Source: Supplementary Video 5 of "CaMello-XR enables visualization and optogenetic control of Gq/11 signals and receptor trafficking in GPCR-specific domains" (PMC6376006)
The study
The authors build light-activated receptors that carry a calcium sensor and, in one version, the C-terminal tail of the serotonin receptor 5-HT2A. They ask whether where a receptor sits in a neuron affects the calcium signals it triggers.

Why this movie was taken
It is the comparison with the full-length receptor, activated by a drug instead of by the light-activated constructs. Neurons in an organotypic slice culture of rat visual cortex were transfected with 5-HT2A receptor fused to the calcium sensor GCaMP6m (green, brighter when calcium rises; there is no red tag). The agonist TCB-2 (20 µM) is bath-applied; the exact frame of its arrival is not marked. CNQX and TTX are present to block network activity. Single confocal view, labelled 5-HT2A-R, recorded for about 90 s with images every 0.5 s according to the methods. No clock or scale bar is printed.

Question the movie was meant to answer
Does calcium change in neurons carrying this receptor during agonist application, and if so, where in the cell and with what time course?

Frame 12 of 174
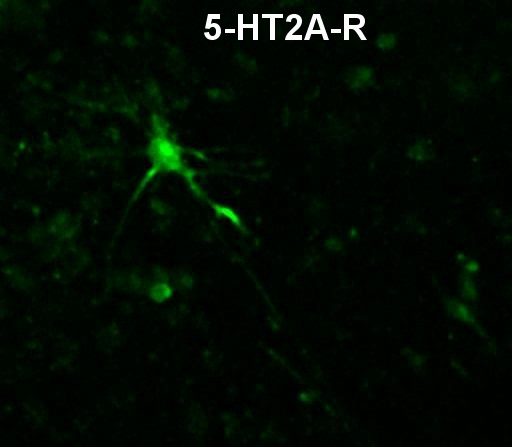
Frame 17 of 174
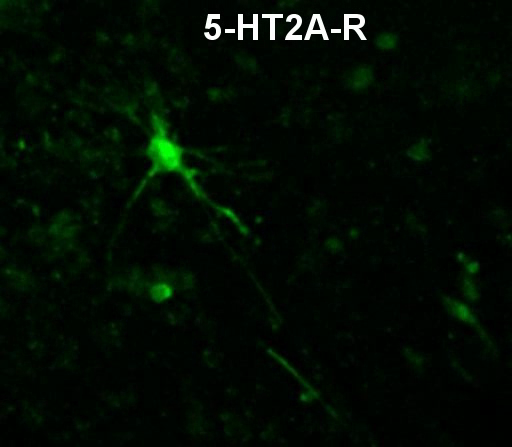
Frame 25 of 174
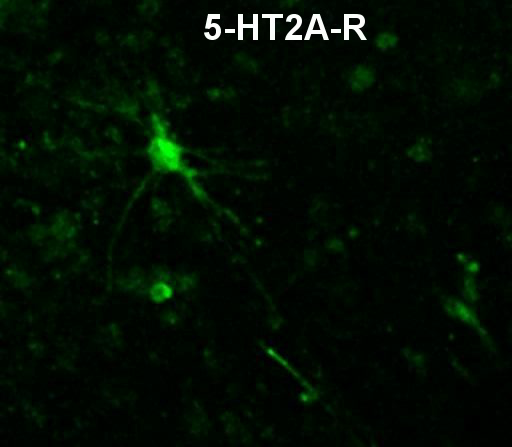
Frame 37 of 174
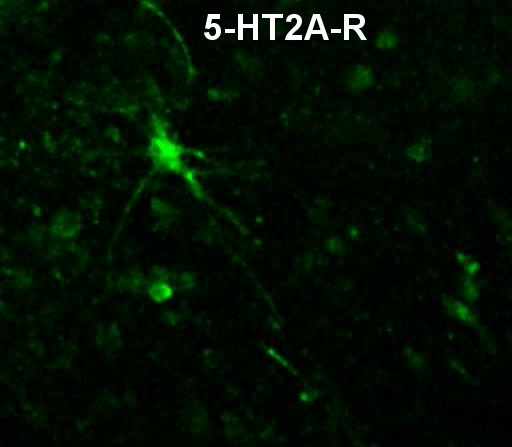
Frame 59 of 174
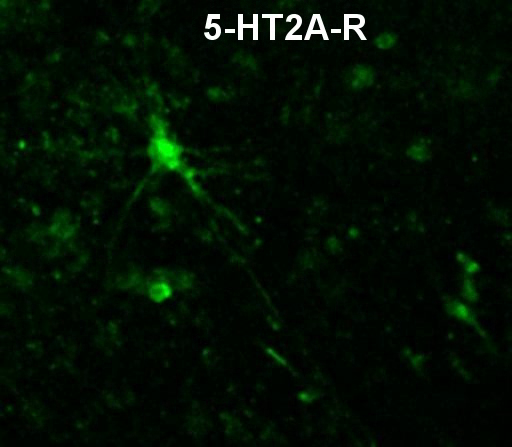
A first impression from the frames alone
Two fixed calcium start sites in one dendritic stretch, usable in either order. Seen: the flare at frame 5 and the one at frame 169 begin at what looks like the same point, at the outer end of the stretch, about 82 s apart once slight field drift is allowed for. The flares at frames 10-15, 75-76 and about 149 centre on a second point nearer the soma. Spread runs outer to inner at frames 5-12 and 169-170, and inner to outer at frames 75-81. Known: calcium release from the endoplasmic reticulum can recur at sites rich in IP3 receptors. Inference: two stable release or entry microdomains are weakly coupled, and either can recruit the other. A transported organelle or a one-way wave would not readily give fixed sites with reversible order. Sites where calcium enters at synapses would also be fixed, so the source is open.

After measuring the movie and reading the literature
Calcium flares recur at two dendrite spots
In one dendrite of one neuron carrying the serotonin 5-HT2A receptor, seven calcium flares over 85 seconds peaked near one or the other of two spots about 12 micrometres apart, but the reverse order of firing rests on a single doubtful pair and nothing shows that one spot triggers the other.

What fails first. Whether one site triggers the other was tested and not supported: circular shifts match the observed cross-correlation 21% of the time, and the event-timing null is 0.09. The calcium source and agonist dependence cannot be tested here: no store or channel block, and the agonist's arrival is unmarked.

What is seen. The neuron carries a 5-HT2A receptor fused to a calcium sensor. One thick dendritic stretch flares repeatedly. After registration, seven primary flares peak near one of two places: three outer (frames 5, 60, 169) and four inner (10, 75, 143-145, 148). Each place scatters by 1-1.3 px; they are 20 px apart, about 12 um by the figure's scale bar. Clustering of the seven beats random placement (p 0.006, or 0.007 weighted by resting brightness), though two groups were chosen after seeing the data.

What speaks against it. A small brightening midway at frames 3-4 precedes the first flare; counted as its start, six of seven fit and clustering is lost (p about 0.15). Frame 144 is also brightest midway. Resting brightness itself peaks near both places, and the outer one lies where the dendrite dims, perhaps leaving focus. Each flare spans several micrometres within its first 0.5 s frame, so 'start site' is too strong.

Order. One clear inner-to-outer case exists: inner at 75, then a separate outer peak at 81, three seconds later. Frames 12-16 are weak. Outer-to-inner with a separate inner peak has one case, 5 to 10-12, the one with the precursor. Frames 169-170 are plain spread. The outer site fires alone at 60-62. Reversible order therefore rests on one doubtful pair.

Repeats. Neither of two other movies shows the pattern. In two neighbouring neurites, 3 of 6 and 2 of 5 events share a position.

Cause (inferred). Recurrent IP3-driven store release is likeliest, about 55%. The paper reports that PLC block abolishes the response in ten cells, and IP3 puffs recur at immobile sites in HEK293 cells (PMC5702060). Entry through NMDA receptors or other channels remains open.

The source paper. Fig. 3c shows this cell, and Video 6 animates both peaks, side by side at frame 81, without analysing them; the text calls such responses 'randomly distributed'. What is left as new is modest: in one dendrite of one cell, flares reuse two places. Reciprocal recruitment is a hypothesis needing faster imaging and store or channel block.

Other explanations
1. Peaks shaped by sensor density or focus (about 20% as main cause). For: resting brightness itself peaks at s about 80 and 98 and dips at 92; the outer spot lies where the dendrite dims, so a signal may enter view there. Against: a brightness-weighted null still gives p about 0.007 for primary peaks (but 0.16 with the precursor), and dF/F0 is higher at the site than midway in the first frame of flares 5, 10, 75, 148 and 169. A focus-independent marker is needed and absent.
2. Entry at fixed synapses or channels (about 15%). For: NMDA receptors and miniature release are not blocked by CNQX and TTX. Against: reported PLC dependence.
3. Distributed starts along the stretch, including a third point near s=87 (about 10%, and it would remove the two-site claim). For: frames 3-4 and 144. Against: the other peaks group tightly.
4. Independent firing with chance timing: not excluded, and compatible with any of the above sources.
5. Drift or focus drift creating order: unlikely; landmarks stable to 0.25 px, dF/F0 of 2-5 within 1 s.
6. Moving organelle: unlikely; positions recur with no travelling object seen.

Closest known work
Nearest opened: PMC5702060 (passages read). IP3-evoked calcium puffs in HEK293 cells recur at the same immobile sites for minutes, under a natural Gq receptor agonist; its introduction cites recurrence in many cell types. Same: Gq signal, recurrent fixed sites. Differs: non-neuronal, 40 ms TIRF imaging, sites defined within 0.96 um. What is left as new: only the setting (one 5-HT2A-receptor dendrite, flares of several micrometres) and an unproven either-order pattern.
PMC6642203 (keyword passages): IP3-sensitive stores in CA1 neurons; nothing on recurring sites in what was read. PMC7813759 (passages): spontaneous dendritic calcium sparks at STIM puncta; no two-site order seen. PMC4089118: opened, no match for the search words.
Not opened, search abstracts only: PMC8302619 and PMC4288706, PMC6045568, PMC9640570 (synaptic dendritic hot spots with spread both ways).
Remembered dendritic hot-spot and puff papers from the Ross laboratory were not testable; two guessed ids were not in the collection.

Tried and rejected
Drift as cause (rejected). Duplicate or spliced frames (none). Saturation creating the sites (a few clipped pixels only). Resting-brightness-weighted null (does not explain the clustering, p 0.007, unless the precursor is counted, p 0.16). Coupling by cross-correlation and event timing (came out not significant). The same pattern in Videos 3 and 4 (not found). Video 6 as replicate (same cell). Not run: onset mapping on dF/F0 alone over every pixel, and any choice of group number made blind to the data.

